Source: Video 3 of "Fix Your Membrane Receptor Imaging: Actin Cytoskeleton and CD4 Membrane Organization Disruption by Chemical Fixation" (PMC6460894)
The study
The authors compare live and chemically fixed COS7 cells (a monkey kidney cell line), using several kinds of light microscopy, to test how fixation protocols affect the actin cytoskeleton, membrane proteins and cell motion.

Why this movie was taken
It is one of four movies of live cells filmed while fixative is added, two with warm (37 °C) and two with ice-cold (4 °C) fixative. This one follows a region with intracellular vesicles and uses the cold fixative. Cells start in culture medium at 37 °C and 5% CO2; at t = 0 min the medium is replaced by 4% paraformaldehyde (PFA) in PEM, a cytoskeleton-preserving buffer. Imaging is phase contrast with white LED light, with no fluorescent marker, so grey levels show optical contrast only. Single panel, one frame every 15 s; the printed clock runs from -4.75 to 15.00 min. Movies were drift-corrected. Scale bar 5 µm.

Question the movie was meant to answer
Does vesicle motion change when cold fixative is added, and if so, how and when?

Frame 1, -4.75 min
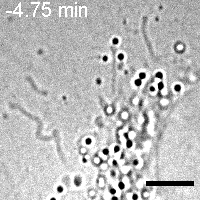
This is the cytoplasm of a living COS7 cell, still in warm medium almost five minutes before fixative. Vesicles crowd a central band, while the flatter cytoplasm beside it holds only a few small granules and several slender, bending threads. The threads are about half a micrometre wide and several micrometres long, so they are probably mitochondria. Without a marker, the vesicles can be sorted only by optical density: the compact dark bodies, roughly 0.6 µm across, are probably lipid droplets or dense lysosomes, and those with pale centres and dark rims could be fluid-filled endosomes, or dense organelles lying at another focal height.

In living cells generally, kinesin and dynein burn ATP to haul such organelles along microtubules in runs and pauses, and between runs the active, crowded cytoplasm jostles them. PFA should stop this by crosslinking proteins, including motors, tracks and the surrounding cytoskeleton. Cold complicates the test, because it slows motors and can destabilise microtubules, but also slows crosslinking and PFA entry.

The organelles look intact, with smooth, continuous threads and round, distinct vesicles, as expected of an unperturbed cell. One frame cannot show motion, so the coming minutes must supply the live baseline against which any arrest is judged.

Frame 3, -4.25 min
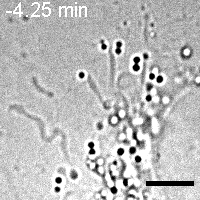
Vesicle transport is vigorous in the still unfixed cell, giving the live baseline this movie needs. Two touching dark vesicles travel together away from the crowded band, covering about 1.6 µm in 30 s and moving the same way in both 15 s steps. That persistence favours motor-driven hauling over random jostling. The average, about 0.05 µm/s, is far below typical kinesin or dynein run speeds, so short runs and pauses are probably hidden between frames. Within the band, vesicles rearrange so much that many cannot be matched from frame to frame.

The probable mitochondria behave unequally. One slender thread pushes its tip roughly 2.5 µm out of the band, mostly in the second step, probably pulled along a microtubule. The long thread at the band's flank keeps its far end nearly in place while its bends reshape, and the short thread beside it slides about 0.6 µm. Such differences between neighbours rule out drift of the whole field.

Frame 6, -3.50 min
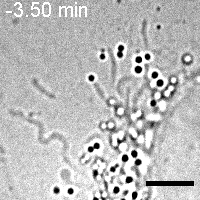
Vesicle traffic in the unfixed cell continues but is uneven: organelles switch between staying put, moving and changing partners. A lone dark vesicle at the end of a slender, probably mitochondrial thread moves about 1.1 µm sideways over three steps, while the long, bent thread largely keeps its place and shape. A touching pair beside the band hardly travels but keeps turning, by roughly 25° over the first 30 s and another 40° in the last 15 s, and in that same step another pair farther out opens a narrow gap. Changing motor engagement or tugging by surrounding filaments could explain such stop-and-go behaviour; at this frame rate it cannot be distinguished from jostling.

One dense grey body beside the band acquires a pale centre within 15 s with only a small sideways shift. This supports the earlier alternative that some pale-centred vesicles are dense organelles at another height, so movement in depth is probably part of the baseline too.

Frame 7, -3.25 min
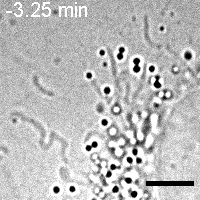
Organelles in the still-living cell keep moving independently, so transport and shape changes remain active more than three minutes before fixative. The two dark vesicles lowest beside the band stay within about 0.3 µm of their places, while a member of the dark trio inside the band closes on its neighbours by roughly 0.5 µm. Motors, or forces passed on through shared filaments, could do this; one step cannot separate them from jostling.

The long, probably mitochondrial thread folds more tightly at its U-shaped bend while its far end barely moves, and the short thread beside it goes from nearly straight to curved. Uneven pulling or cytoplasmic pushing on flexible organelles would explain this.

A pale-centred body outside the band turns solidly dark after shifting only about 0.35 µm, the reverse of the earlier switch. This strengthens the case for movement in depth, although a small focus change could contribute. Inside the band, rearrangement again defeats reliable matching.

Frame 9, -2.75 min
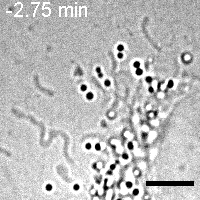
Organelle movement stays vigorous but intermittent in the unfixed cell, with neighbours parting while others remain together. The two lowest dark vesicles, nearly still before, spread from about 1.7 to 2.8 µm apart, almost entirely in the second 15 s step. One covers most of that distance, so a motor probably engaged on it, although a single long step cannot exclude a push from moving cytoplasm. The touching pair at the band's flank holds through the first step and then opens a gap, whereas two other touching pairs stay coupled. Contact here therefore does not imply fusion or lasting attachment.

A large dark body at the far flank becomes pale-centred within 15 s, almost without sideways movement, and remains so. Nearby pairs stay dark, favouring local movement in depth over whole-field defocus. The long, probably mitochondrial thread keeps its U-bend, but its adjoining kink rounds into a smooth arch, showing flexible reshaping. Beside the band, several dark vesicles regroup too quickly to trace individually.

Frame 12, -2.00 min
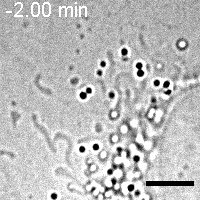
The long, probably mitochondrial thread appears to divide in the unfixed cell. At -2.50 min its outer end is already thinned and slightly offset from the rest. By -2.25 a narrow gap separates the two, with a small dark granule sitting at it, and by -2.00 a compact fragment lies almost 2 µm from the shortened thread. A widening gap across two frames favours real fission over a stretch tilting out of focus, although phase contrast could miss a thin connection. In mammalian mitochondria generally, Drp1 constricts such sites with help from the ER and actin, and lysosomes join over half of divisions at a late step (PMC8429648); whether this granule is a lysosome, or only passing, is unknown. The U-bend also loses its visible continuity, but only in the last frame, so a second break is uncertain.

Transport continues. A pale-centred vesicle travels outward by about 0.75, 0.6 and 0.3 µm in successive steps, suggesting a slowing directed run. One dark vesicle stays nearly still for 30 s, then jumps about 1.2 µm toward the band. Such stop-and-go motion remains normal before fixative.

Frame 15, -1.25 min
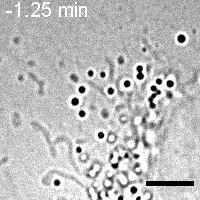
Organelle traffic stays vigorous just over a minute before fixative, with no sign of slowing. A touching pair of dark vesicles beside the band travels outward together by roughly 1 µm in 30 s, then appears to part in the last step, ending about 1.5 µm apart. Another pair stays coupled and shifts only slightly, so local forces or attachments must differ. At the band's far edge, small dark bodies gather into a chain, perhaps along a shared track.

The probable mitochondria also remain active. A hooked thread low beside the band lengthens visibly outward by over 1 µm in the last 30 s, and the short curved thread straightens and then kinks. The compact fragment stays separate from the long thread throughout, strengthening the case for fission. The arch meets that thread again, so the suspected second break was probably only lost contrast.

The large pale-centred body moves about 1 µm and darkens while other vesicles stay pale, again favouring local movement in depth.

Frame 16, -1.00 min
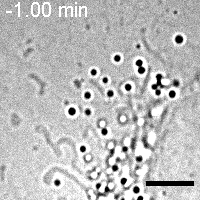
Organelle movement remains fast in the still-living cell one minute before fixative, and several neighbours now move as a group. The long, probably mitochondrial thread and the dark and pale vesicles beside its arch all shift about 0.4 to 0.5 µm toward the crowded band, while the vesicle within the nearby hooked thread hardly moves. That rules out whole-field drift and suggests a local push or shared cytoskeletal link, rather than separate motors pulling each organelle.

Elsewhere neighbours move independently. Three spaced dark vesicles beside the band move 0.6 to 1.1 µm in different directions, while the touching pair advances outward by about 0.6 µm and stays coupled. The chain at the far edge folds into a compact cluster, so its alignment was brief and gives little support for a shared track.

A grey body near the pair turns dark and sharp after shifting 0.4 µm, again consistent with movement in depth. Two bodies beside the cluster may have swapped places or focus; 15 s sampling cannot tell. The hooked thread has stopped lengthening.

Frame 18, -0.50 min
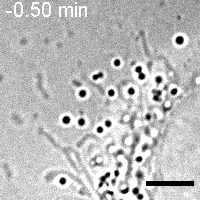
Half a minute before fixative, organelle transport is still fast and reverses direction. The touching dark pair, previously advancing, moves outward another 0.5 µm, then comes back by about 1.1 µm, turning as it goes but staying coupled. Opposing kinesin and dynein on shared cargo commonly produce such reversals, although a pull from surrounding cytoplasm would look similar. At the outer flank, the largest dark vesicle moves almost 1 µm and then nearly stops, while its neighbour covers roughly 0.65 µm in each step. Two small dark vesicles close from 1.5 µm to contact within 15 s and stay together; this is docking or chance contact, not demonstrated fusion.

The arch of the long, probably mitochondrial thread keeps its shape for 15 s, then flattens into a narrow hairpin alongside the thread, whose outer tip barely moves. One pale-centred vesicle probably turns dark as its neighbour stays pale, again suggesting movement in depth. The live baseline therefore shows no slowing.

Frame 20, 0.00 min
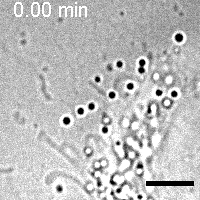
Organelle movement is still fast as the clock reaches 0.00 min, so the cell shows no arrest at the nominal moment of fixative addition. PFA has had at most an instant to act, making this effectively the last baseline point. The dark vesicle beside the large one at the outer flank moves about 0.6 and then 0.8 µm, mostly in one direction, while the large one hardly shifts. That contrast suits motor hauling of one cargo beside a paused or tethered one. A small touching pair separates; one member stays nearby, and its partner may be the grey body now about 1.5 µm away, whereas the larger touching pair farther along stays coupled.

A short, probably mitochondrial thread at the far periphery swings by roughly 60° and then 50°, and the short curved thread folds sharply at -0.25 min and straightens again by 0.00, so pulling or cytoplasmic flow still reshapes them. The hooked and long threads largely hold their outer ends.

Many vesicles in the band become pale-centred by -0.25 min, while several flanking ones stay dark. Movement in depth could explain this, but a slight focus shift, perhaps from handling the medium, cannot be excluded; it should not be read as fixation damage.

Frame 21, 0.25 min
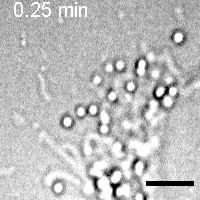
Most organelles have become strikingly still within the first 15 s of cold fixative. Over a dozen vesicles outside the crowded band stay within about 0.2 µm of their places, the touching pair keeps its orientation, and the probable mitochondria hold their bends and ends. Before fixative about half of the matched vesicles moved more than 0.3 µm per step and the faster ones 0.5 to 1 µm, so this is the first sign of slowing. One vesicle in the flanking row has shifted about 0.4 µm and another near the far flank about 0.3 µm; they may have done so in the first seconds, before they too stopped. Early crosslinking could already act this fast: in the study's companion movie with warm fixative, vesicles also stop within this interval, without any chilling. Chilled motors may add to it here, but one quiet step cannot separate the two or prove lasting arrest.

Nearly every dark vesicle, thread and granule turns pale together, best explained by a focus shift as cold liquid arrives, not by altered contents or fixation damage. This corrects the earlier sorting: pale centres are poor evidence for fluid-filled endosomes, since the same bodies can look dark or pale. The band itself cannot be matched reliably.

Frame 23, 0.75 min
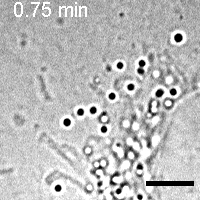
The cytoplasm now looks locked in place: the arrest that first appeared 15 s after fixative lasts through two more steps. About ten matched vesicles outside the band end within about 0.05 µm of where they began, and the touching pair neither turns nor separates. Two members of the far-flank trio shift at most about 0.2 µm, so slight creep or focus-related displacement remains possible. The long, hooked and short probable mitochondria keep their bends and ends, and several pale vesicles in the band can now be matched as well.

Such uniform stillness suits early crosslinking that fastens organelles to surrounding proteins, since motor failure alone might leave some visible jostling. Cooling also weakens motors and ATP-driven agitation, however, and this movie cannot separate the two.

Many vesicles and threads turn dark again in place as focus recovers, confirming that their earlier paleness was optical. Those still pale probably lie at another height or differ in density.

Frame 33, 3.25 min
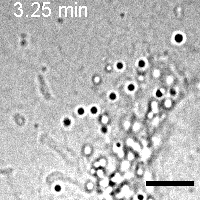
The arrest holds for another 2.5 min, so the organelles are now immobilised and not merely pausing. About ten matched vesicles outside the band end within roughly 0.1 µm of where they were, less than many crossed in a single 15 s step before fixative. The probable mitochondria keep their bends and ends where still visible, with no sign of new fission or retraction.

Two small vesicles near the touching pair are dark from 1.00 through 2.75 min and turn pale at 3.00 in a single step, when the pair's lower member also fades, while most larger vesicles stay dark. Each keeps its site, so a sudden focus step through organelles at slightly different heights explains this best. The lower member has faded in place rather than left: the pale spot below it was already there as a separate small dark granule. A small dark body in the band disappears and returns at the same site, suggesting its depth is also fixed.

Crosslinking probably now sustains the arrest. If the cold medium is rewarming, chilled motors alone should regain some movement, but its temperature is not shown. At this resolution, vesicles and threads show no obvious swelling or breakdown.

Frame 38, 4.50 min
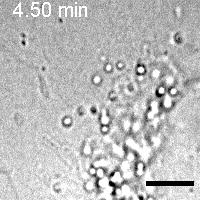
The organelles remain locked in place 4.5 min after cold fixative, with no sign of restarting transport. Matched vesicles outside the band stay within about 0.1 µm of their sites, and the small paired granules at the thin periphery keep their spacing. The short, probably mitochondrial thread also holds its position. Continued arrest increasingly favours crosslinking over a brief chill, although medium temperature is still unknown.

The vesicles change optically one after another: the end member of the flanking row fades by 3.75 min and is pale by 4.25, whereas the largest vesicle stays dark until 4.00. Slow focus drift through organelles fixed at different heights explains this order best; refractive changes during fixation could contribute. The long and hooked threads fade while the peripheral granules sharpen, so the fading is not evidence of breakdown.

At the touching pair, a pale spot grows at the lower member's former site as the upper member loses contrast, supporting fading in place rather than departure.

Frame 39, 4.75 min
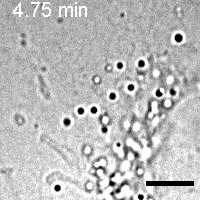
The organelles remain locked in place, and those that had faded are still present at their old sites. At least nine vesicles outside the band turn dark together within about 0.1 µm of their earlier positions, including the flanking row, the largest vesicle and the one beside the hooked thread. The long and hooked probable mitochondria regain their outlines with the same bends, so they had not broken down.

Fading took about a minute, but recovery takes one step, while the peripheral paired granules blur. That fits a focus correction through organelles fixed at different heights, and weakens the alternative of refractive change during fixation. Two vesicles near the touching pair stay pale, probably lying at another depth or differing in density.

The touching pair's upper member is dark again at its former site. Its lower partner leaves only a faint grey band, so fading in place remains likely but unproven for that vesicle. Nothing suggests that transport has restarted.

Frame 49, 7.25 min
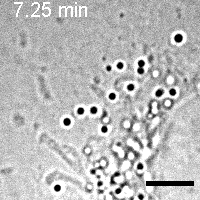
The organelles remain locked in place through 7.25 min, with transport still absent. At least ten matched vesicles outside the band end within about 0.1 µm of their earlier sites. Vesicles already hidden or pale before this interval come back where they had been: by 5.25 min the touching pair's lower member is dark again directly below its partner, and it then stays there. Its fading in place, earlier unproven, is now well supported.

One of the two pale vesicles near that pair also turns dark in place, and the other loses its pale centre, favouring depth over density as the reason they looked different. In the band, one ringed body gains a dark upper part by 5.25 min and then holds still, so this is probably focus rather than a jump.

The long and hooked, probably mitochondrial threads show clearer outlines with the same bends. Extensive crosslinking probably holds the organelles to their surroundings, although the movie cannot show the bonds directly or whether the medium has rewarmed.

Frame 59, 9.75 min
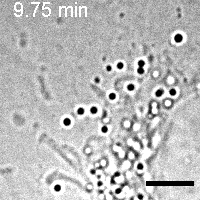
The organelles stay locked in place for another 2.5 min. About a dozen matched dark vesicles outside the band, including the touching pair, the flanking row and the largest vesicle, end within about 0.05 µm of their earlier sites, and even ringed bodies inside the band can be matched. The long and hooked probable mitochondria keep the same bends and ends, with no visible swelling, fission or breakdown. Almost ten minutes without resumed transport or visible jostling fits a crosslinked cytoplasm better than motors merely slowed by a brief chill, although the medium's temperature remains unknown.

The one clear change is optical: the small vesicle that had just lost its pale centre, beyond the upper flank of the band, darkens mostly between 8.25 and 9.25 min without moving, then stays dark. It was already dark at this same site between 1.00 and 2.75 min, so it has neither newly arrived nor changed its contents. The paired granules at the thin periphery and the short thread also sharpen in place, which suits a slow focus drift.

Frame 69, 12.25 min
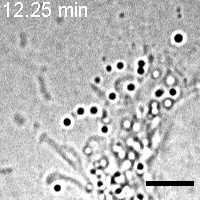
The cytoplasm stays arrested through 12.25 min, with no organelle resuming transport. The matched dark vesicles outside the band, including the touching pair, the flanking row and the largest vesicle, remain within about 0.05 µm of their sites. Even the small granules and the short, probably mitochondrial thread at the thin periphery keep their places, so the immobilisation reaches well beyond the crowded band. The long and hooked threads show the same bends and ends, without visible swelling or fragmentation.

A tiny body below the paired pale vesicles at the band's upper edge alternates between pale-centred and dark without travelling. Small focus changes probably explain this, although slight residual movement in depth cannot be excluded for so small an organelle.

The longer arrest adds support for crosslinking as what holds the organelles, but without a view of the bonds or the temperature it reveals nothing new about how the first, abrupt stop was shared between cold and PFA.

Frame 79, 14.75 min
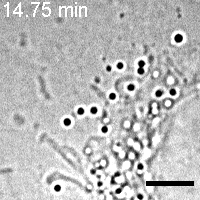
The cell's organelles remain arrested to 14.75 min, with no return of transport or visible jostling. The touching pair, the flanking row, the largest vesicle and even pale bodies inside the band stay within about 0.05 µm of their sites, and the probable mitochondria keep their bends and ends. The small vesicle above the flanking row, dark since about 9 min, fades to grey without moving, while a thin thread at the band's upper flank becomes clearer, so slow focus drift explains these changes better than altered contents.

The movie's answer is therefore a rapid stop, within the first 15 s frame after cold fixative, followed by nearly 15 min without recovery. Crosslinking probably maintains it. The companion movie with warm fixative stops just as fast, so chilling is not needed for such a stop, but without a cold, PFA-free control its share here stays unknown. Stillness of whole organelles also does not show that every molecule is fixed: in other cells, most of one membrane receptor stayed mobile after PFA alone (PMC5051640), and cytosolic protein was not completely fixed after 20 min of formaldehyde at 4 °C (PMC6288139).

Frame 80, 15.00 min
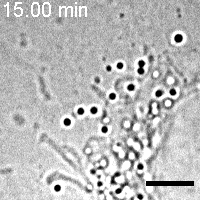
The organelles do not visibly move in this last 15 s step, so the arrest lasts to the end of the recording. Every matched dark vesicle outside the band, including the touching pair, the flanking row and the largest vesicle, stays at its site, as do the ringed and pale bodies at the band's upper end. The long, hooked and short threads, probably mitochondria, keep their bends and ends. The faint grey texture between organelles fluctuates, but no more than frame-to-frame noise, so it gives no evidence of residual flow.

Before fixative, a step this long often carried a vesicle 0.5 to 1 µm. That none now moves measurably fits a cytoplasm still held by crosslinks, though the movie does not show those bonds directly and the share of the first stop due to cold remains unresolved.

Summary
In the living COS7 cell, vesicles and thread-like organelles, probably mitochondria, moved by stop-and-go transport. Motors on microtubules probably drove the persistent runs, with pushes from the surrounding cytoplasm and filaments adding jostling and bending. From -4.75 to 0.00 min, vesicles typically moved a few tenths of a micrometre per 15 s step, the faster ones 0.5 to 1 µm or more; they paused, reversed, paired and parted. Threads extended, folded and swung, and one appeared to divide between -2.50 and -2.00 min. Transport did not slow before fixative.

By 0.25 min, most organelles were nearly still, with a few shifts of 0.3 to 0.4 µm since 0.00. By 0.75 min the arrest was almost complete. Matched vesicles then stayed within about 0.1 µm of their sites to 15.00 min, and threads kept their bends without visible swelling or fragmentation. Crosslinking of organelles to their protein surroundings probably sustained this; chilled motors may have contributed to the first stop. Later switches between dark and pale, including abrupt ones at 3.00 and 4.75 min, occurred in place and mainly reflect focus.

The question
Yes, vesicle motion changes abruptly: vigorous transport gives way to near-stillness within one 15 s interval after cold fixative, then lasting arrest. The movie answers whether, how and when clearly for vesicles outside the crowded band; inside it, rearrangement prevented reliable matching before fixative. The frames to -0.25 and 0.00 min show the active baseline, 0.25 min the stop with a few small shifts, 0.75 min the near-complete arrest, and 4.75 and 15.00 min the same vesicles still in place. The timing is limited to 15 s, and small movements in depth could be missed. The cause is only partly answered. In the companion movie with 37 °C fixative, vesicles stop in the same interval and stay stopped, so PFA can do this without chilling; but a cold, fixative-free control is lacking, so any added effect of cold remains unknown. Organelle arrest also does not prove molecular fixation, which elsewhere was still incomplete for cytosolic protein after 20 min of formaldehyde at 4 °C (PMC6288139).

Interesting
1. A long thread apparently shed a compact fragment at -2.25 to -2.00 min, which remained separate afterwards. A small dark granule lay at the gap as it opened. This could be mitochondrial fission near a tip, perhaps with a lysosome at the site, as in over half of divisions elsewhere (PMC8429648), or a chance passer-by. I am moderately sure of the separation, less of the thread's and granule's identities. Live mitochondrial and lysosome dyes with labelled Drp1, imaged faster, would test it.

2. A thread and neighbouring vesicles moved together by 0.4 to 0.5 µm around -1.00 min, while a vesicle nearby hardly moved. A shared cytoskeletal link or local cytoplasmic flow could carry them. The group shift is fairly certain, its cause not. Labelled microtubules, actin and ER, with drugs disrupting each filament, would separate these.

3. Touching vesicles travelled and reversed as pairs, then sometimes parted, as around -0.50 to 0.00 min. They could be tethered temporarily or share a motor-driven track. The coupling is fairly certain, though slow sampling leaves some partner identities uncertain. Sub-second three-dimensional tracking with lysosome and lipid-droplet markers would show what pairs with what and for how long.

